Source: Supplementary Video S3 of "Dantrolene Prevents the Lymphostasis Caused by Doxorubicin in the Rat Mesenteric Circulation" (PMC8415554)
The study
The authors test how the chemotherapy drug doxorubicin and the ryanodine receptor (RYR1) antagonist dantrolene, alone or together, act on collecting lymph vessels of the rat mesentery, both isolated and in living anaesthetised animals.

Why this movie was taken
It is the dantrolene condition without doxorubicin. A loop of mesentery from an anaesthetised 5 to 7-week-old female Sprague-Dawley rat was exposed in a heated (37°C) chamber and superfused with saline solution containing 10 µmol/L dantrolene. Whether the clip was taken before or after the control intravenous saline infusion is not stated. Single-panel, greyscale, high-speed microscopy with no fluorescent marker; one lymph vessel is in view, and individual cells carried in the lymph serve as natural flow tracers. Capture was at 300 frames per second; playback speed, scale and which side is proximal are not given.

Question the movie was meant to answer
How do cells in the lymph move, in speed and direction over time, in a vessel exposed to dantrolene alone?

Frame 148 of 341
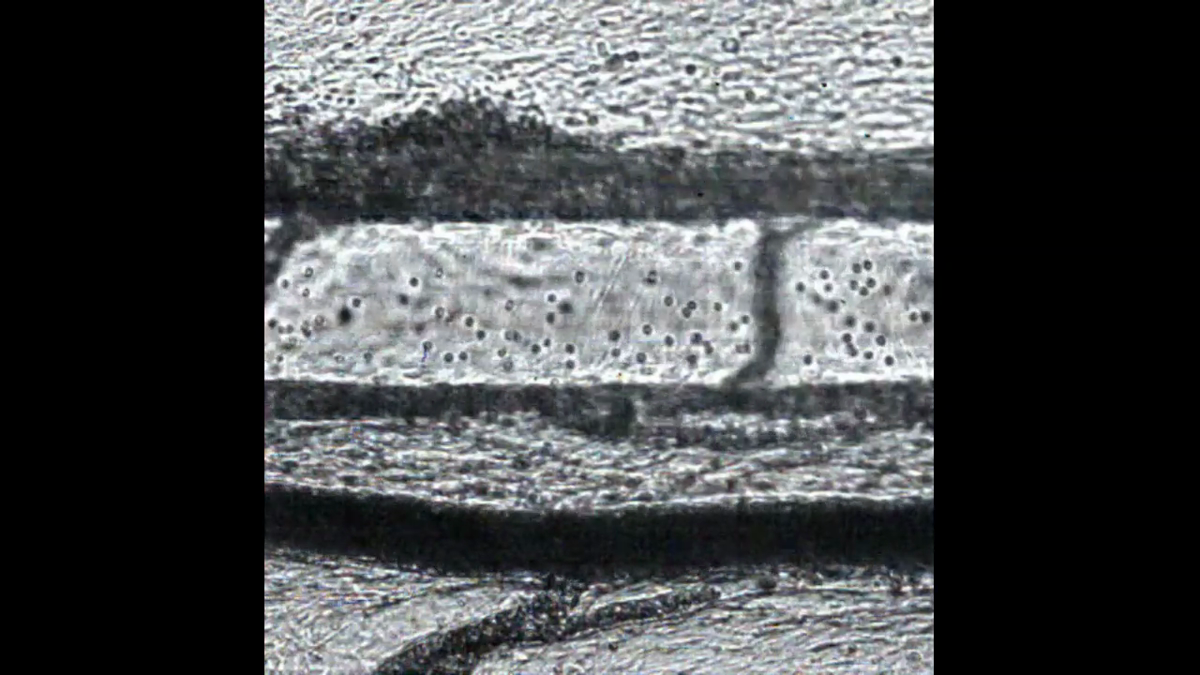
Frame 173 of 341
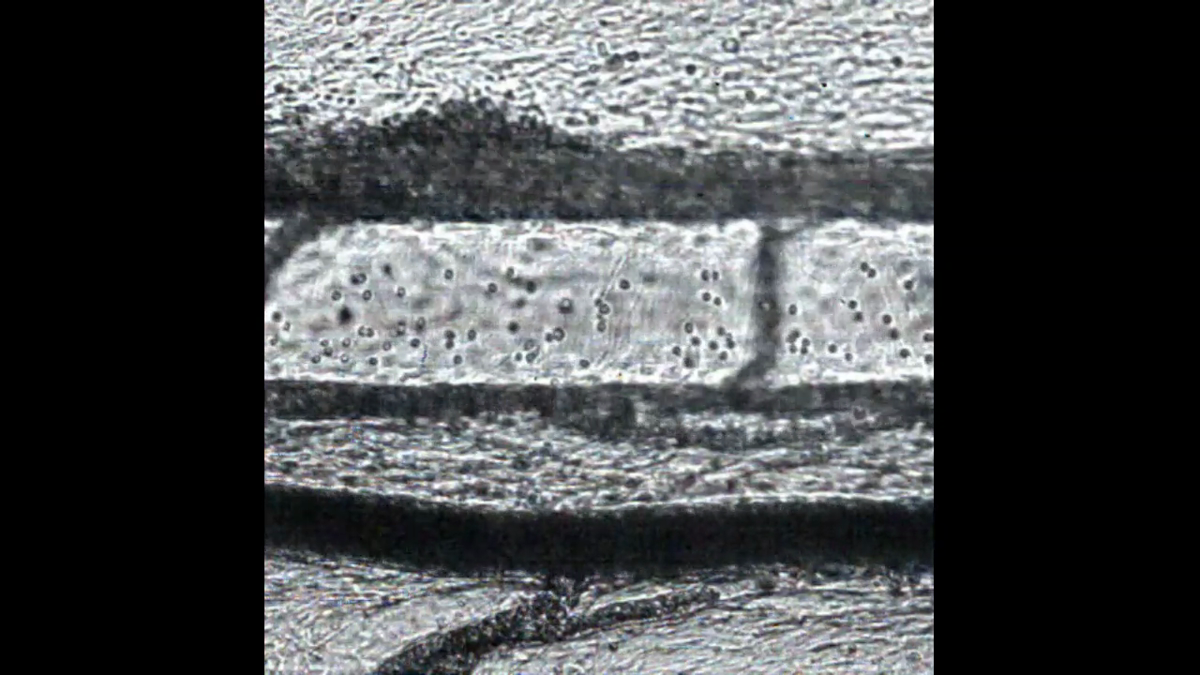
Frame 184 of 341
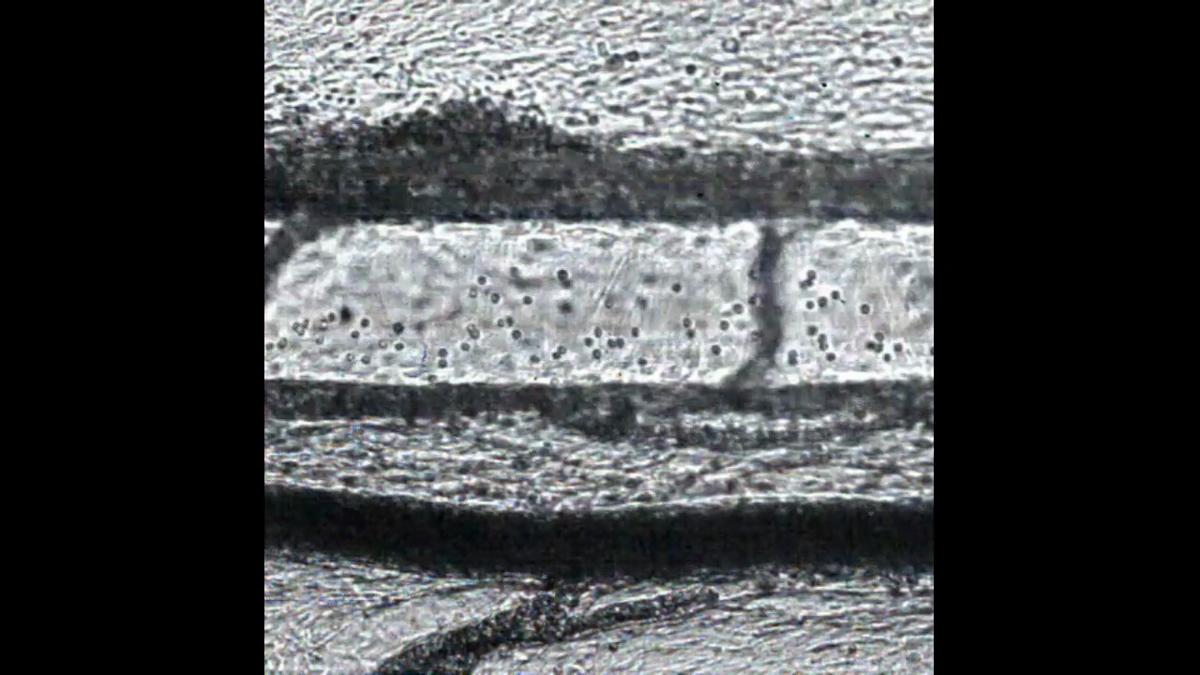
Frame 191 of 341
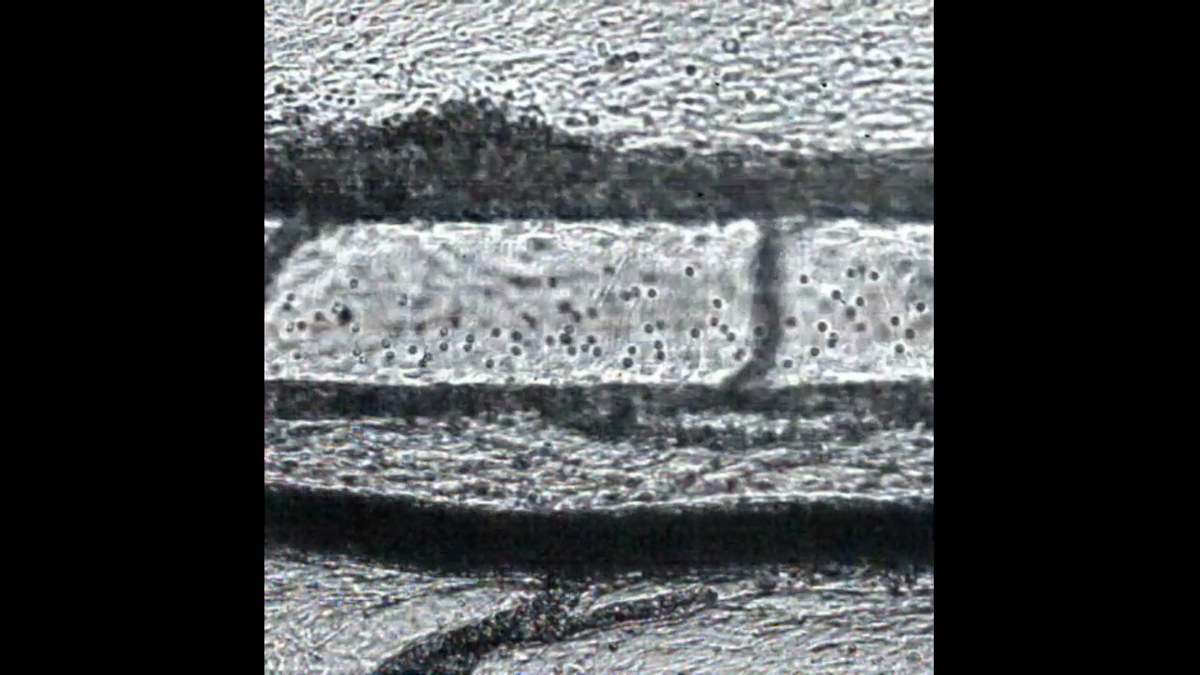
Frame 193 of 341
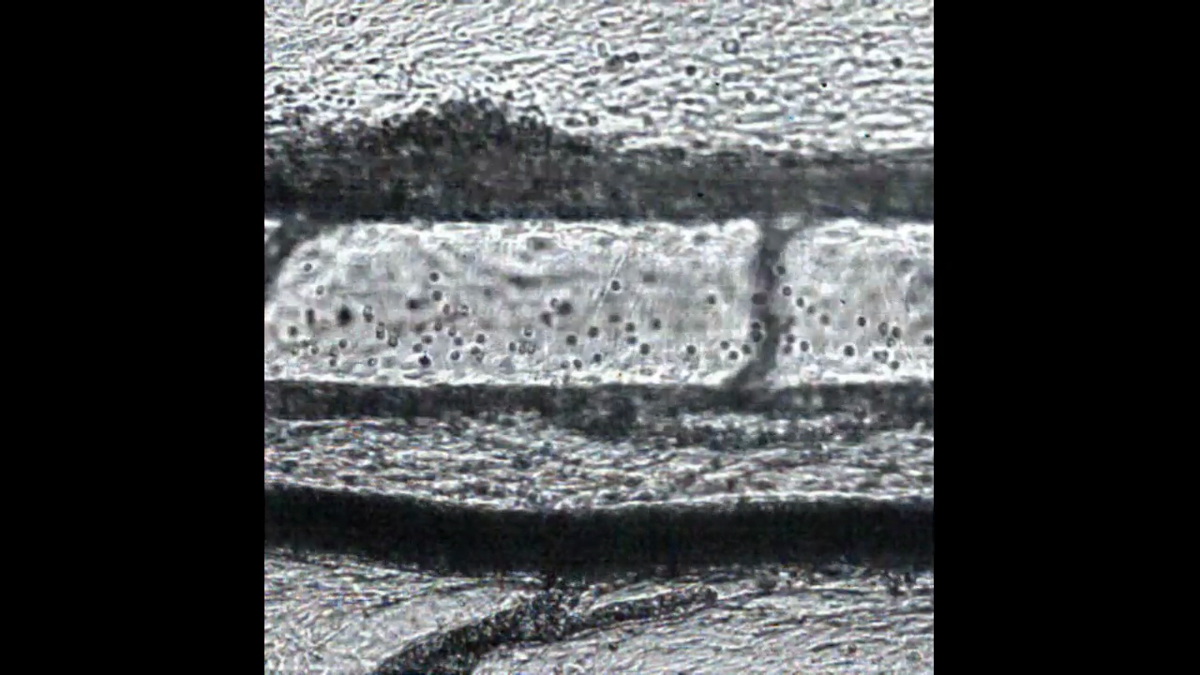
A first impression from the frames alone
Lymph cells unmix and remix like an echo when the flow reverses. Seen: cells near the strand lie in almost the same places in frames 156 and 173, although frame 166 between them shows the lymph displaced backward and neighbours pulled apart. Pairs that are close in 156 are well separated in 166 and close again by 173-176. Smaller versions appear in 11/21, 28/40 and 279/292. Notes report that red cells in nearby vessels do not return to an earlier pattern, so this is not replay. Known: very slow viscous flow is kinematically reversible. Inference: over these excursions the lymph cells behave as passive tracers, with no detectable sticking, migration or collision scattering. Each reversal is a natural in vivo test, and a cell that failed to return would mark itself as adhering or interacting.

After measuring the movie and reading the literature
Lymph cells retrace their paths when flow reverses
When lymph in a living rat's vessel briefly ran backward and then forward again, 38 of the 40 cells followed all the way round came back to about a tenth of a cell width from their start, after neighbours had been pulled apart, as expected of particles carried by slow viscous flow.

Two tests could not be run: the Reynolds number of this vessel (no scale or playback rate), and a positive control for adhesion. The cause is therefore inferred; the return itself is seen.

Lymph in this vessel sometimes pauses and runs back. The first reader saw cells near the crossing strand in the same places before and after one reversal. That is correct. Lumen correlation with frame 156 drops to about zero during backflow and recovers to 0.88 at frames 171-172, slightly earlier than stated. Blood in the upper neighbouring vessel does not recover (0.07-0.08), and drift is at most 0.15 px, so this is neither replay nor stage movement.

Of 76 spots, 40 were followed to frame 172 and 38 of these returned, with a median error of 0.8 px after excursions of 7-74 px, regardless of distance. Zoomed frames suggest that the other two are tracker swaps. Forward and backward tracks made independently agreed for 34 of 39 cells. Without tracking, 82-83% of spots had a partner within 3 px, against 3-9% at other times. Twenty-one close pairs were offset by a median 21 px and then reunited to 0.8 px. Thirteen lost spots have no partner at 171 and remain untested.

Other reversals agree unevenly: 279/292 gives 0.90 and 11/21 0.82, but 28/40 only 0.38, and in the fast 28/33 event 4 of 5 followed cells missed by more than 6 px. Two of three other movies, the control and the crowded doxorubicin + dantrolene clip, show returns; the doxorubicin clip is not testable. So the effect is not peculiar to dantrolene.

The likely explanation is ordinary: slow viscous flow is kinematically reversible. A Reynolds number of about 0.45 in an isolated lymphatic fits by analogy, and return of particles after small shear is known physics.

The wider inference needs trimming. A firmly stuck cell never moves, so it returns perfectly; crawling over so few frames would be invisible; sparse cells moving a few widths rarely collide. What is supported is that the followed moving cells behave as passive tracers over this excursion.

Crowding remains an open lead: 9 of 18 cells returned within 3 px at 16-30 px excursion in Video 4, against 7 of 7 here, but the comparison is confounded.

The paper plots brief negative velocities (Figure 3C) and, in the passages read, does not mention cells returning.

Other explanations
1. Replayed or duplicated frames: blood decorrelates (0.07-0.08) and motion is smooth. <0.01.
2. Different cells in similar places by chance: chance match 3-9% against 82-83%; 38 of 40 continuous tracks return. 0.02.
3. Rigid tissue or stage motion: drift <=0.15 px, excursions differ tenfold. <0.01.
4. Elastic tethers to the wall: no stationary anchor is seen and cells are swept through the field by forward flow elsewhere in the clip. 0.01; not tested separately.
5. Tracker survivorship (cells that fail to return are the ones lost): 36 of 76 spots lost; 23 of them have a partner at 171, 13 do not. A minority of non-returners is not excluded. This does not overturn the main return.

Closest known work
Nearest opened: PMC8357335 (passages), micro-PIV in isolated lymphatics; states that earlier in situ rat mesentery studies used lymphocytes as tracers, assuming that they follow laminar flow faithfully. Same: passive tracers in slow lymph. Left as new: a direct cell-by-cell return check in vivo, small in scope.
PMC6848189 (passages): particles return after small periodic shear and fail above a threshold; cites Pine 2005 and Corte 2008 (not opened). Same physics; differs: superconducting vortices, no cells.
PMC8415554 (source, opened): reversals plotted, return not discussed.
PMC4932526 (Doppler OCT of lymph) and PMC6456495 (entrainment to oscillatory flow): search openings only, not opened.
Eight searches plus a check found no return test for lymph cells; open-licence titles and abstracts only.

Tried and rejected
Band cross-correlation as a displacement curve: unreliable in fast or near-wall parts. Template 'recovery' with +-12 px search: mid-frame chance 60-98%, uninformative. Second template follower: 5-6 of 90 cells kept in fast events; its contrary counts are given above. Video 2 similarity map: dominated by wall contraction. Snapped tracker: favours slow cells, so its small errors are optimistic. One script failed for a missing module; one ran out of memory after its main results. Crowding-dependent loss of return: left open, not claimed.

